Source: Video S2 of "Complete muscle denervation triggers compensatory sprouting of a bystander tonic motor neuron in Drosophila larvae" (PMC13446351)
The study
The authors genetically kill or silence chosen motor neurons in Drosophila larvae and examine how a spared neighbouring motor neuron, the muscles and crawling respond. They focus on four dorsal-longitudinal muscles per hemisegment (1, 2, 9 and 10), each normally supplied by its own tonic motor neuron plus one shared phasic motor neuron.

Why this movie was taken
It is a baseline for the muscle imaging. The opening title card gives the genotype: CQ, 27E09 and 94G06-lexA driving AOP-RPR, a cell-death construct aimed at all tonic and phasic motor neurons of muscles 1, 2, 9 and 10, including MN1. Muscles express the calcium sensor GCaMP6f (44H10 enhancer), which is brighter when calcium rises; the signal is shown in false colour from dark blue through purple to brighter tones (colour scale not stated). Single view of the body wall of an intact third-instar larva, 5× objective, during forward peristalsis. In the matching figure posterior is right and anterior left; this is probably the same here. Scale bar 100 µm. Frame interval not stated.

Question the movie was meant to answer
Which body-wall muscles, if any, show calcium changes and shortening during crawling in this genotype?

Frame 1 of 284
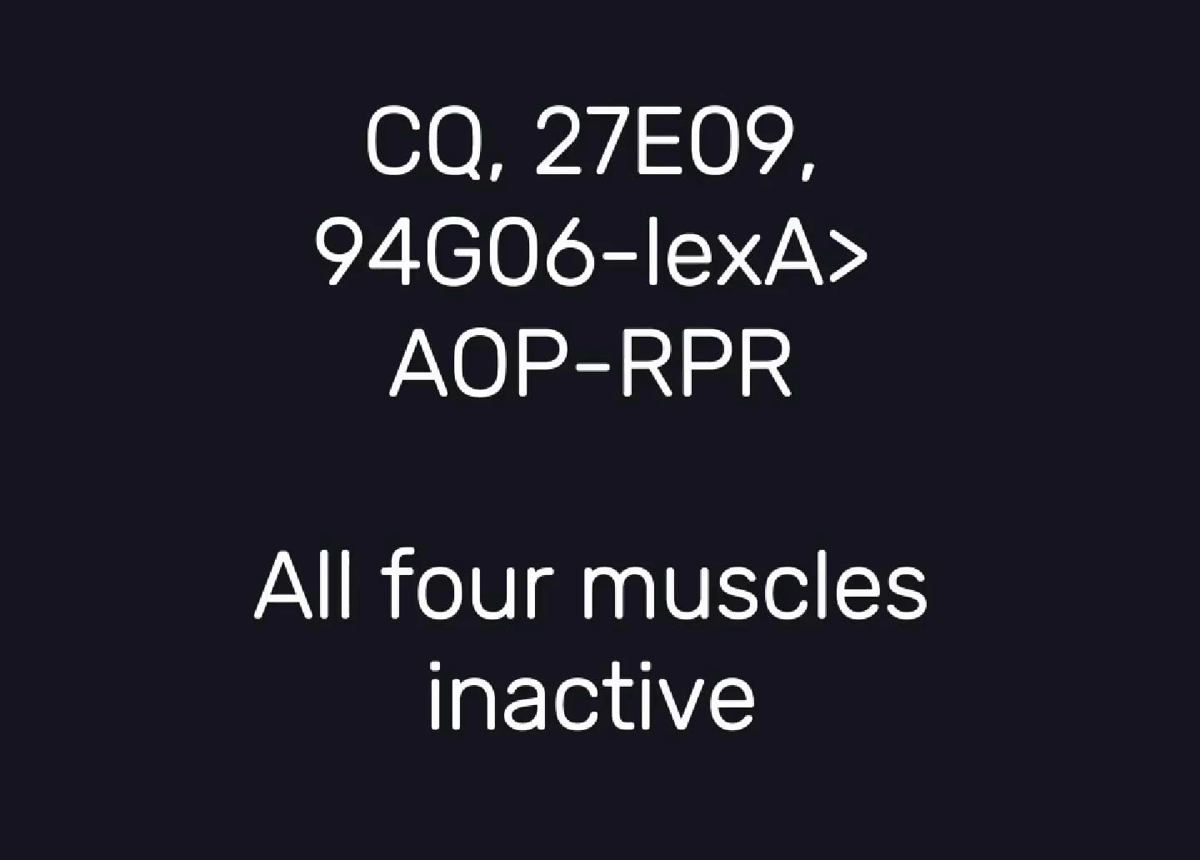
Each dorsal-longitudinal muscle of the larval body wall (1, 2, 9 and 10) is a single multinucleate fibre that contracts only weakly, if at all, without its nerve. Normally a tonic motor neuron dedicated to that fibre and a phasic neuron shared by all four release glutamate onto it. The fibre depolarises, calcium enters and is released from the sarcoplasmic reticulum, and the sarcomeres shorten. In forward crawling, central circuits recruit these neurons segment by segment from tail to head, so in an intact larva a wave of calcium and shortening should travel forward.

Here the three drivers express Reaper, which in fly cells blocks the caspase inhibitor DIAP1 and so triggers apoptosis. With both kinds of input targeted, GCaMP6f should show whether any drive still reaches these four muscles. Ventral and transverse muscles should keep their nerves and report the wave. Their dorsolateral neighbours are less clean controls: the shared phasic neuron also supplies muscles 3, 4, 11, 19 and 20, and CQ-lexA has been used to image the tonic neurons of 3 and 4 as well as of 2, 9 and 10 [PMC6994239]. Calcium matters more than length, because a silent fibre could be shortened or dragged passively by active neighbours.

No larva is visible yet: the opening card gives only the genotype and the authors' verdict, "All four muscles inactive". That is a claim to test against the coming frames, and muscle state and the completeness of neuron killing cannot be judged here.

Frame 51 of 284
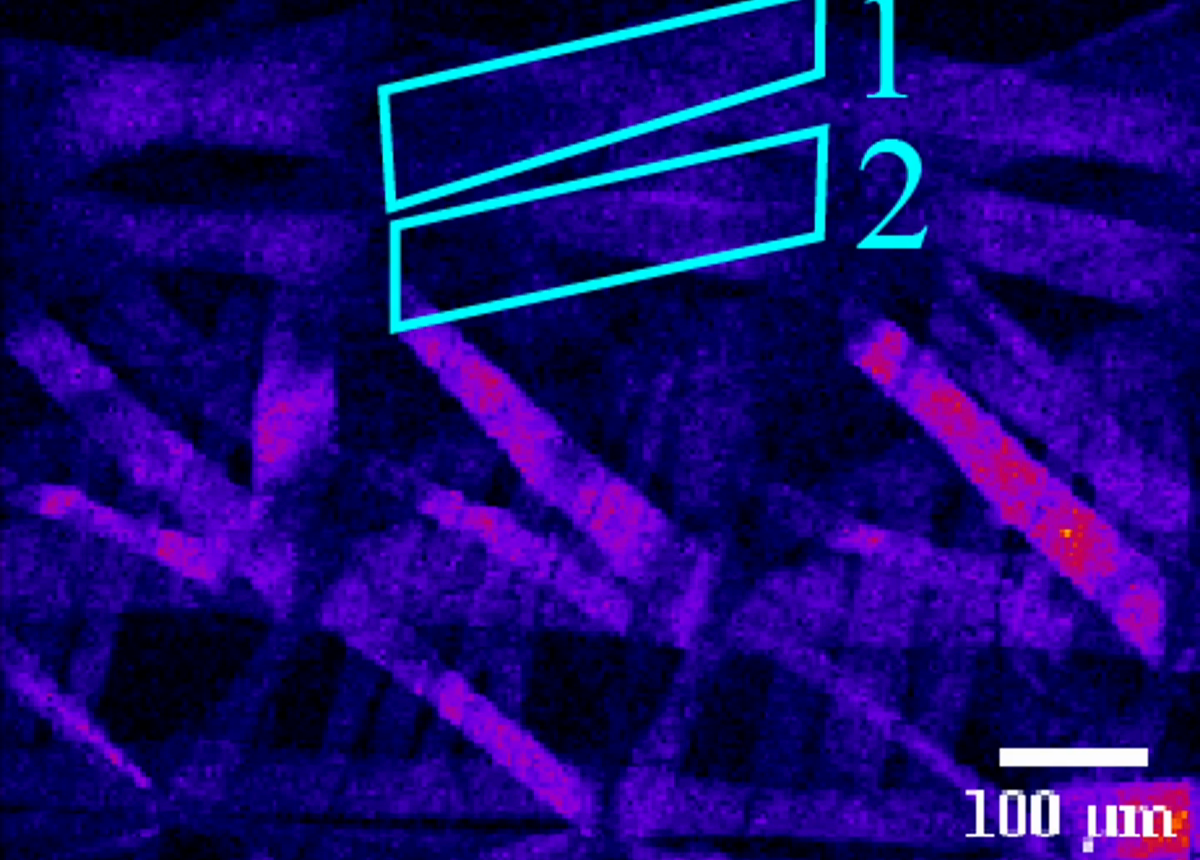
Muscles 1 and 2 are still present in this larva but their GCaMP6f signal is low, as expected for fibres receiving little or no motor drive. Both outlined fibres stretch faintly across one segment, about 300 µm long, and their counterparts in the adjacent segments are only slightly brighter. In other fly work, body-wall muscles form and attach without innervation, so losing these neurons need not remove the fibres.

The oblique muscles just lateral to them have a stronger signal, brightest in the presumed posterior segment. Those fibres probably keep their own tonic neurons, even if they lose the phasic neuron they normally share with the dorsal group, and this gradient could be an approaching forward wave. However, GCaMP6f level, fibre thickness and depth also set brightness, so one instant cannot separate high calcium from high resting signal.

Normal muscles 1 and 2 would also be dim between waves. The real test is whether they stay dim and long while these neighbours rise and shorten. Muscles 9 and 10 are not marked, so their state is still unknown.

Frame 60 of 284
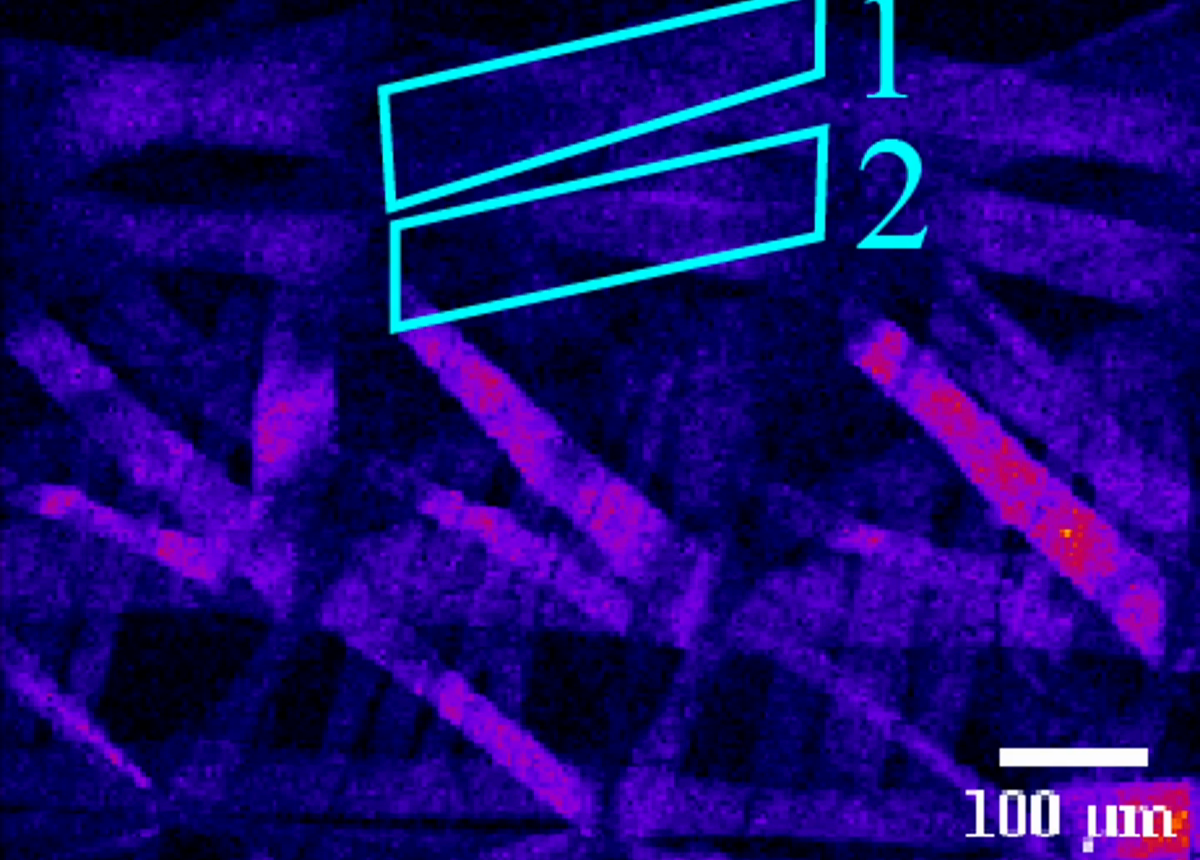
The muscles show no change over this interval: muscles 1 and 2 keep the same low GCaMP6f signal and length, and the brighter oblique fibres lateral to them neither brighten nor shorten. Even the fine speckle within each fibre repeats exactly, which living muscle and a noisy detector would not produce, so this is almost certainly one image held still while the outlines identify the fibres.

The stillness therefore says nothing about whether muscles 1 and 2 are silent, or whether the larva is pausing between waves. It also leaves open whether the stronger signal in the presumed posterior oblique muscle is the front of a forward wave or just a higher resting level. That needs frames in which these oblique fibres, probably still innervated, change in calcium and length, so that muscles 1 and 2 can be compared with them through the same wave.

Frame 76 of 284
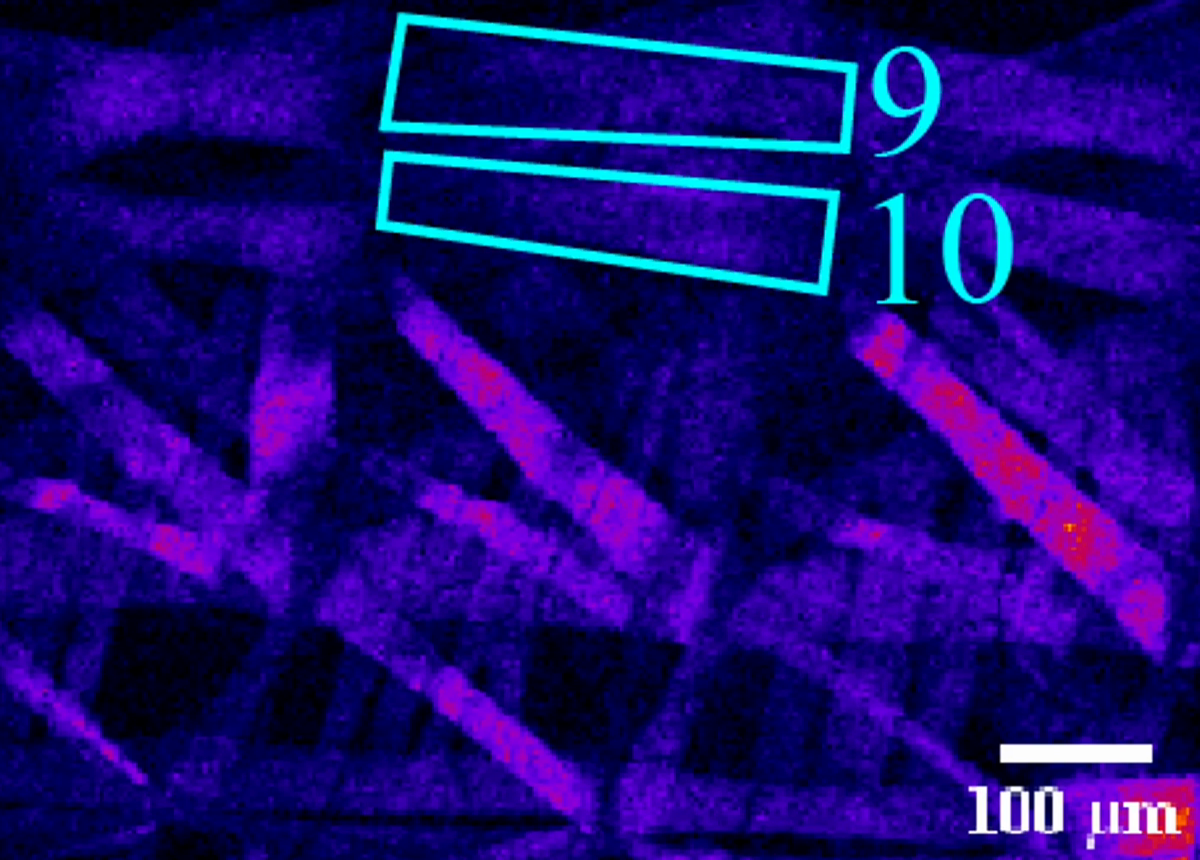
Muscles 9 and 10 are now located in the same segment, and the region they share with muscles 1 and 2 still has low GCaMP6f signal. Their outlines slope the opposite way to those of 1 and 2 and overlap them, matching the known anatomy: 1 and 2 are the internal dorsal acute fibres, while 9 and 10 are the dorsal obliques just outside them, nearer the cuticle. Crossing layers let the body wall pull along slightly different axes.

In this view the two layers' signals add together, so my earlier reading of a dim signal in "muscles 1 and 2" should be widened to all four fibres. If this patch stays dim through a wave, all four are likely silent; if it brightens, the source would be harder to assign.

The lateral oblique fibres keep the same length and pattern of signal, consistent with the same held image, so no wave has yet tested any of these muscles.

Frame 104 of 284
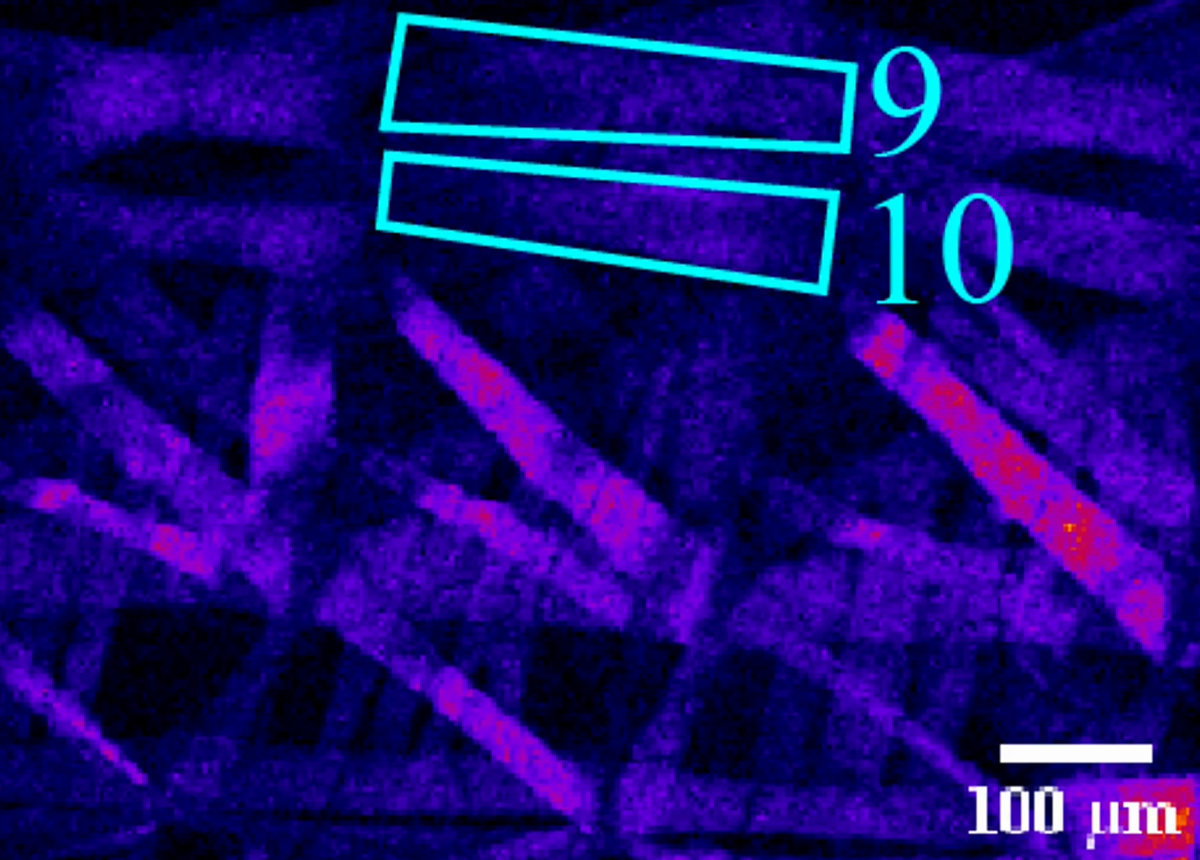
The muscles did not visibly change over this interval. The region of muscles 9 and 10 keeps the same low GCaMP6f signal and length, and the lateral fibres, including the brightest oblique one, keep the same brightness pattern down to the fine speckle, so this is still the held identification image.

The stillness is therefore not evidence of paralysis. Motor neuron loss and an ordinary pause between waves would both leave these four fibres dim here. The lateral fibres, which probably still have their nerves, have not yet been seen to rise and fall in calcium either, so their stronger signal may be resting level rather than activity. The test is still to come: a wave in those neighbours, with or without a calcium rise in the overlapping layers of 1, 2, 9 and 10.

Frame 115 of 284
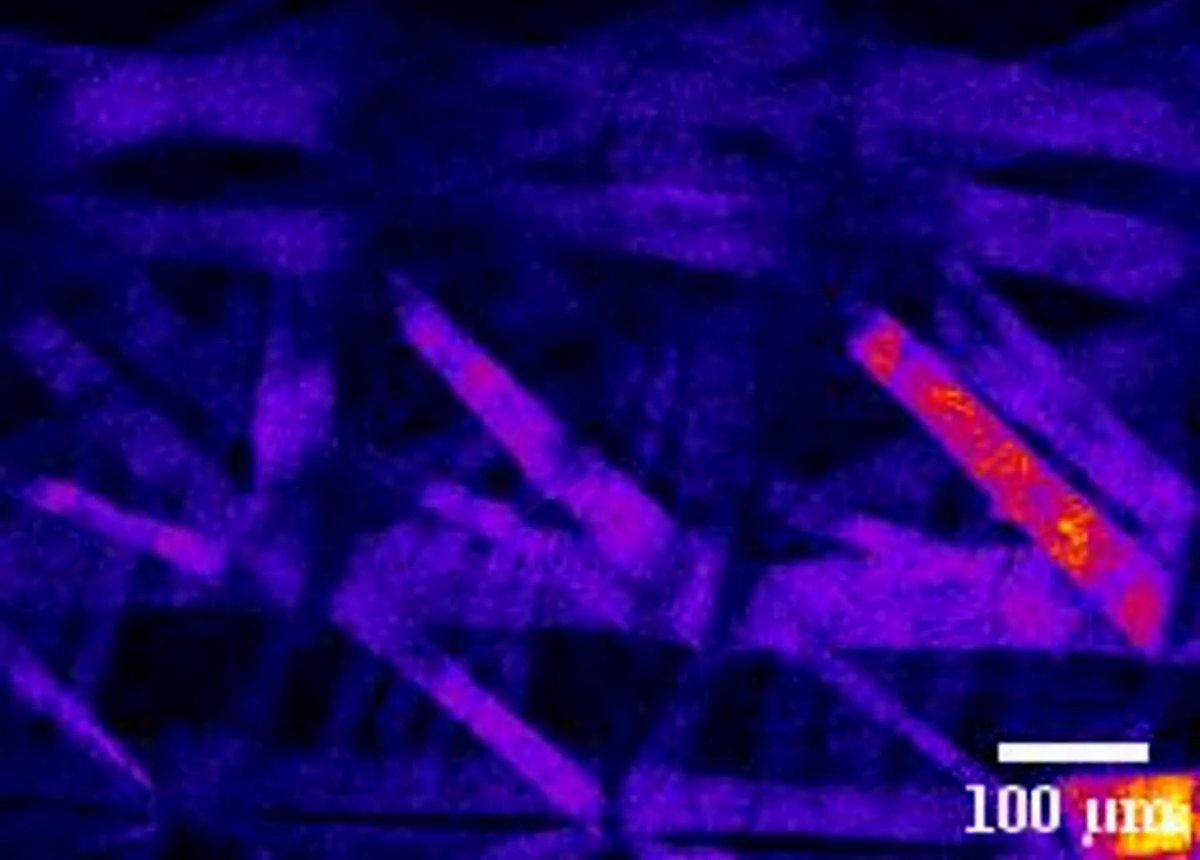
The lateral muscles of the presumed posterior segment have begun to take up a calcium signal, so the larva's motor circuit is active and a forward wave is probably arriving. GCaMP6f rises along the whole brightest oblique fibre, in the broad group of fibres beside it and in a more ventral fibre at the posterior edge. The matching broad group one segment anterior rises only slightly, and the most anterior obliques do not rise, as expected if recruitment starts at the tail end. The posterior oblique has not visibly shortened. Calcium normally precedes force, so this is probably the start of activation.

Muscles 1, 2, 9 and 10 show no comparable rise, and nor do their counterparts in the posterior segment, beside the active obliques. That is the first hint that drive is missing from the dorsal group. The outlined segment is still a weak test, because the wave has barely reached its own lateral muscles.

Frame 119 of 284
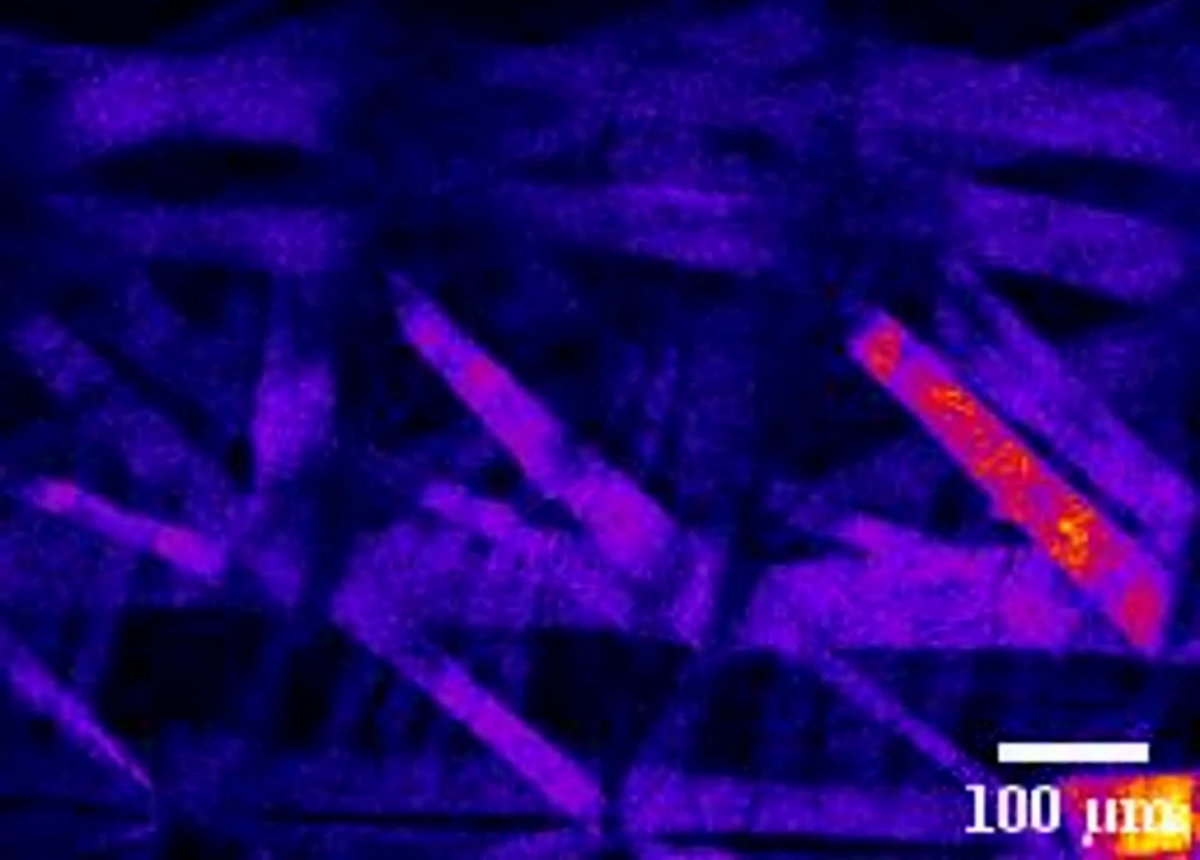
The muscles show no measurable change over this interval. The posterior oblique fibre keeps its high GCaMP6f signal at the same length, the anterior obliques stay at their intermediate level, and the region of muscles 1, 2, 9 and 10 remains dim and unshortened. The fine speckle within the fibres repeats as well, so this is probably one recorded image shown across several movie frames rather than calcium held at a plateau.

The wave has therefore not advanced in any way that can be read here, and the continued dimness of the dorsal group adds no new evidence of lost drive. It also qualifies my previous note: if recorded images are repeated like this, the posterior rise was seen as a single step, so its speed and the delay between calcium and shortening cannot be judged from it. The next distinct image should show whether the lateral fibres one segment anterior are recruited, and whether their dorsal neighbours follow.

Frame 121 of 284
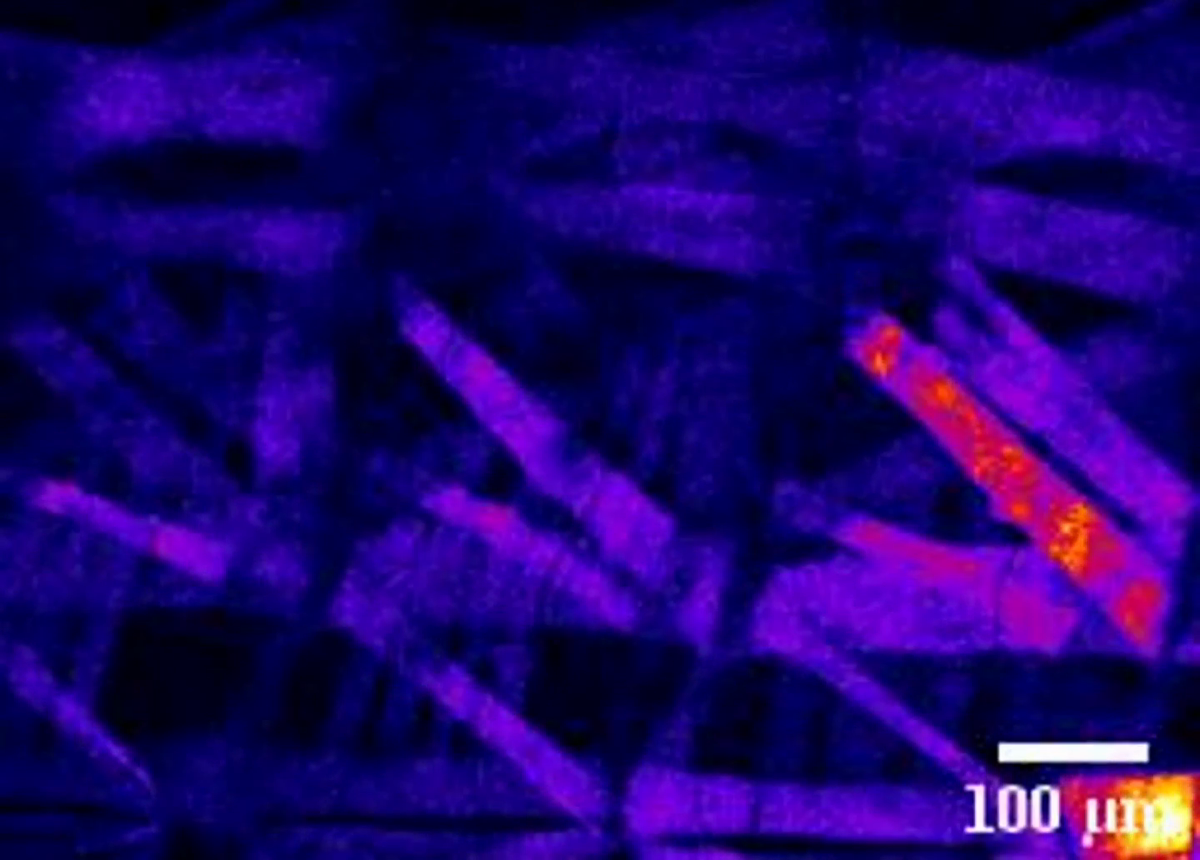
The motor circuit is recruiting more of the presumed posterior segment's muscles, consistent with a forward wave building there. GCaMP6f rises modestly in the narrow fibre along the dorsal edge of the broad lateral group, and in the thin oblique and longitudinal fibres ventral to it, while the brightest oblique holds its high level. Motor neurons that fire at slightly different times within a segment would produce this fibre-by-fibre recruitment, as described in other larval work.

One segment anterior, the matching narrow fibre also brightens a little, but its large oblique dims slightly, so the wave has not clearly entered that segment; small focus shifts could explain changes this size. No fibre shortens measurably, so force is probably still low.

The dorsal muscles of the posterior segment show no clear rise beside these activating neighbours, modestly strengthening the hint of lost drive. The outlined muscles 1, 2, 9 and 10 stay dim too, but still await the wave.

